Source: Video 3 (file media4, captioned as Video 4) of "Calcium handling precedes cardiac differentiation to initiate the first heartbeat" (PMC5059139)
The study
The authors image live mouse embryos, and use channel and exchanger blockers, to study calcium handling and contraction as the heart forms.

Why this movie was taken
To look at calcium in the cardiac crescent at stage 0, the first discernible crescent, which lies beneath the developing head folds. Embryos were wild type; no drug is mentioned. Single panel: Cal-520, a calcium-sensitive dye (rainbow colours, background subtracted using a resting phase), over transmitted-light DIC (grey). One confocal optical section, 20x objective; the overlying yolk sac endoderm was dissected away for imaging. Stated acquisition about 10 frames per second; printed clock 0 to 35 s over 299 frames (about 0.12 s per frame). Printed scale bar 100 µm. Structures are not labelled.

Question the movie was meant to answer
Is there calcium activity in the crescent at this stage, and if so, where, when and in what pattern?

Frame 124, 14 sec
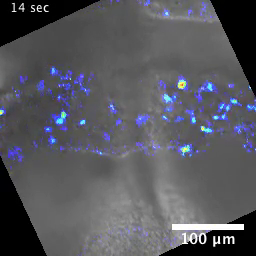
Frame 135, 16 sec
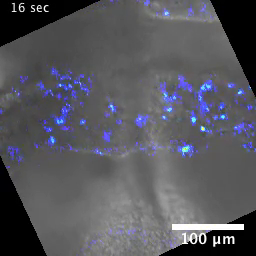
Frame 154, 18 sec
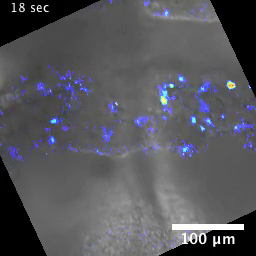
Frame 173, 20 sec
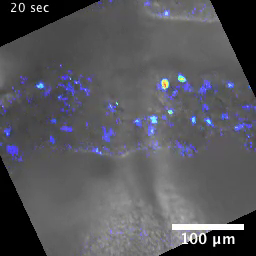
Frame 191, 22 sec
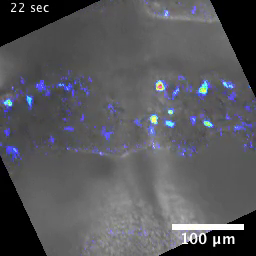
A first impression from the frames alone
Local hotspot that fires strongly every 2-3 s from touching or nearby sites. Seen: within a zone about 25-30 µm across, strong calcium peaks appear at about 15, 17-18, 20, 22 and 25 s, from slightly different sites. The site that peaks at 22 s dips at 24 s and peaks again at 25 s. The zone is weak before about 14 s and quiet after about 26 s. Most other sites rise strongly only once. Inference: recurrence may belong to a small group that passes activity between members, a possible precursor of a local pacemaker. It could also be several unrelated cells in a crowded area. Five peaks do not establish a rhythm.

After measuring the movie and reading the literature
Three neighbouring pre-heart cells flash in turn
In one mouse embryo labelled as not yet beating, three neighbouring cell-sized spots in the future heart gave five calcium flashes about 2.5 seconds apart, but a single ten-second run cannot show that the cells were linked.

First, what could not be tested: there is one stage 0 wide-field movie, 35 s long, with no membrane label, so neither recurrence of the pattern nor coupling between these cells can be checked.

Before the mouse heart beats, cells of the cardiac crescent show slow, uncoordinated calcium rises (SACOs). One patch at the antero-medial edge of a wing was said to fire every 2-3 s.

The patch is real. Its signal peaks at 14.9, 17.3, 20.1, 22.4 and 24.9 s. Three cell-sized sites account for 5 of 27 strong events: B twice, C once, D twice. B and D are 2 of 22 strong sites with a clear repeat within 3 s, falling to 12% and 27% of the lower peak; 17 of 22 sites fire once. My first drift check failed its control; a working one finds at most 0.25 px per axis. With weaker events included, other discs hold six or seven events, so the zone is special only among strong ones.

Is it a relay? In favour, so even a train arose in 0.2-1.4% of shuffles, though that test was framed after seeing it. Against, five-event trains of any evenness are common by chance (14-70%), evenness alone gives p=0.06 if cells need 1.5 s to recover, a separate peak in lower B at 17.85 s breaks the rhythm (CV 0.37), and neighbours elsewhere fire together no more than chance (p=0.27). Two of five peaks also have nearby peaks in the rest of the tissue. I favour two doublets and a chance neighbour, about 55%, over a relay, about 30%. Cause is untested either way.

A pacemaker precursor is poorly supported: the spacing, about 24 per minute, is near the stage 1 beat rate, but activity stops after 10 s, and first beats are reported in lateral foci.

The paper covers part of this. Fig 2C is this movie and arrows B's first flash; the rest of the sequence is not shown there. Fig 4I,J show other stage 0 embryos as stills. The text says repeats at one site within 20 s are rare, under 3 per minute per cell, so the doublets are exceptions. In the high-resolution file 0 of 7 regions re-fired fully within 20 s; one cell in the ES-cell file did so after 3 s. The Discussion already suggests entrainment by a pacemaker cell. What is left as new is a description, in one embryo, of two fast doublets and one ordered run. Longer raw recordings with a membrane label would test it.

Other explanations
1. Local relay or shared trigger B to C to D, about 30%. For: adjacent sites in strict turn, even intervals, shift-null p 0.002-0.014. Against: one train, post hoc test, no general neighbour coupling, 17.85 s sub-peak (CV 0.37); 2-3 s delay is slow for electrical coupling (inference).
2. Weak tissue-wide timing shared by both wings, about 5%. For: rest-of-tissue peaks at 16.9 and 22.7 s. Against: only 2 of 5 match; r=0.19, p=0.16.
3. Pacemaker precursor, about 4%. For: 24/min lies at the low end of the stage 1 beat rate in Fig 2A. Against: it stops after 10 s, does not spread, first beating foci are reported laterally, and in one beating crescent (Video 3 file) the wave rises first in the wing on the left of the image. That is a different embryo and stage, so position is only weakly tested.
4. Merged or out-of-plane cells, about 4%. Cannot be excluded, especially for the lower part of B.
5. Artefact, about 2%. No repeats, drift at most 0.25 px per axis with a working control.

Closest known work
Nearest, opened: PMC5059139 (source). Same: SACOs in individual cells with variable frequency, and a proposal that a pacemaker cell entrains neighbours. Left as new: only the description of two same-site doublets (2.2 and 2.5 s) and an ordered five-event run over three adjacent sites, n=1 embryo.
PMC4285868 (opened by keyword): beating and Rhod-2 transients in early mouse hearts, same resting-frame subtraction; returned passages mention no pre-beating trains.
PMC9780451 (opened by keyword): sinoatrial model where cells that are not pacemakers together make rhythm; simulation, adult tissue.
PMC4710702 and PMC8178324 (not opened): calcium or beat synchronization in cultured cardiomyocyte clusters.
Zebrafish first-heartbeat work that I recall was not returned by searches (21, 27, 32) and is untested, so 'no closer report' covers only what these searches reach.

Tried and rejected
Withdrawn: the a check drift test (missed planted shifts), replaced by a check. Earlier statement that no disc elsewhere exceeds 3 events: true only for strong events. Neighbour coupling: eight settings (two levels, two lags, with and without zone), p 0.27-0.75. Same-site fast refiring: 3 against 1.0 expected, p=0.055; 1 against 0.55, p=0.47 without the zone. Of those 3 pairs, one (182,84) dips only to 67%. Site (222,127) was called twice by the detector, but its trace has no trough (ratio 1.01). Whole-field synchrony: not significant. The ES-cell file doublet has shoulders and is a single cell.

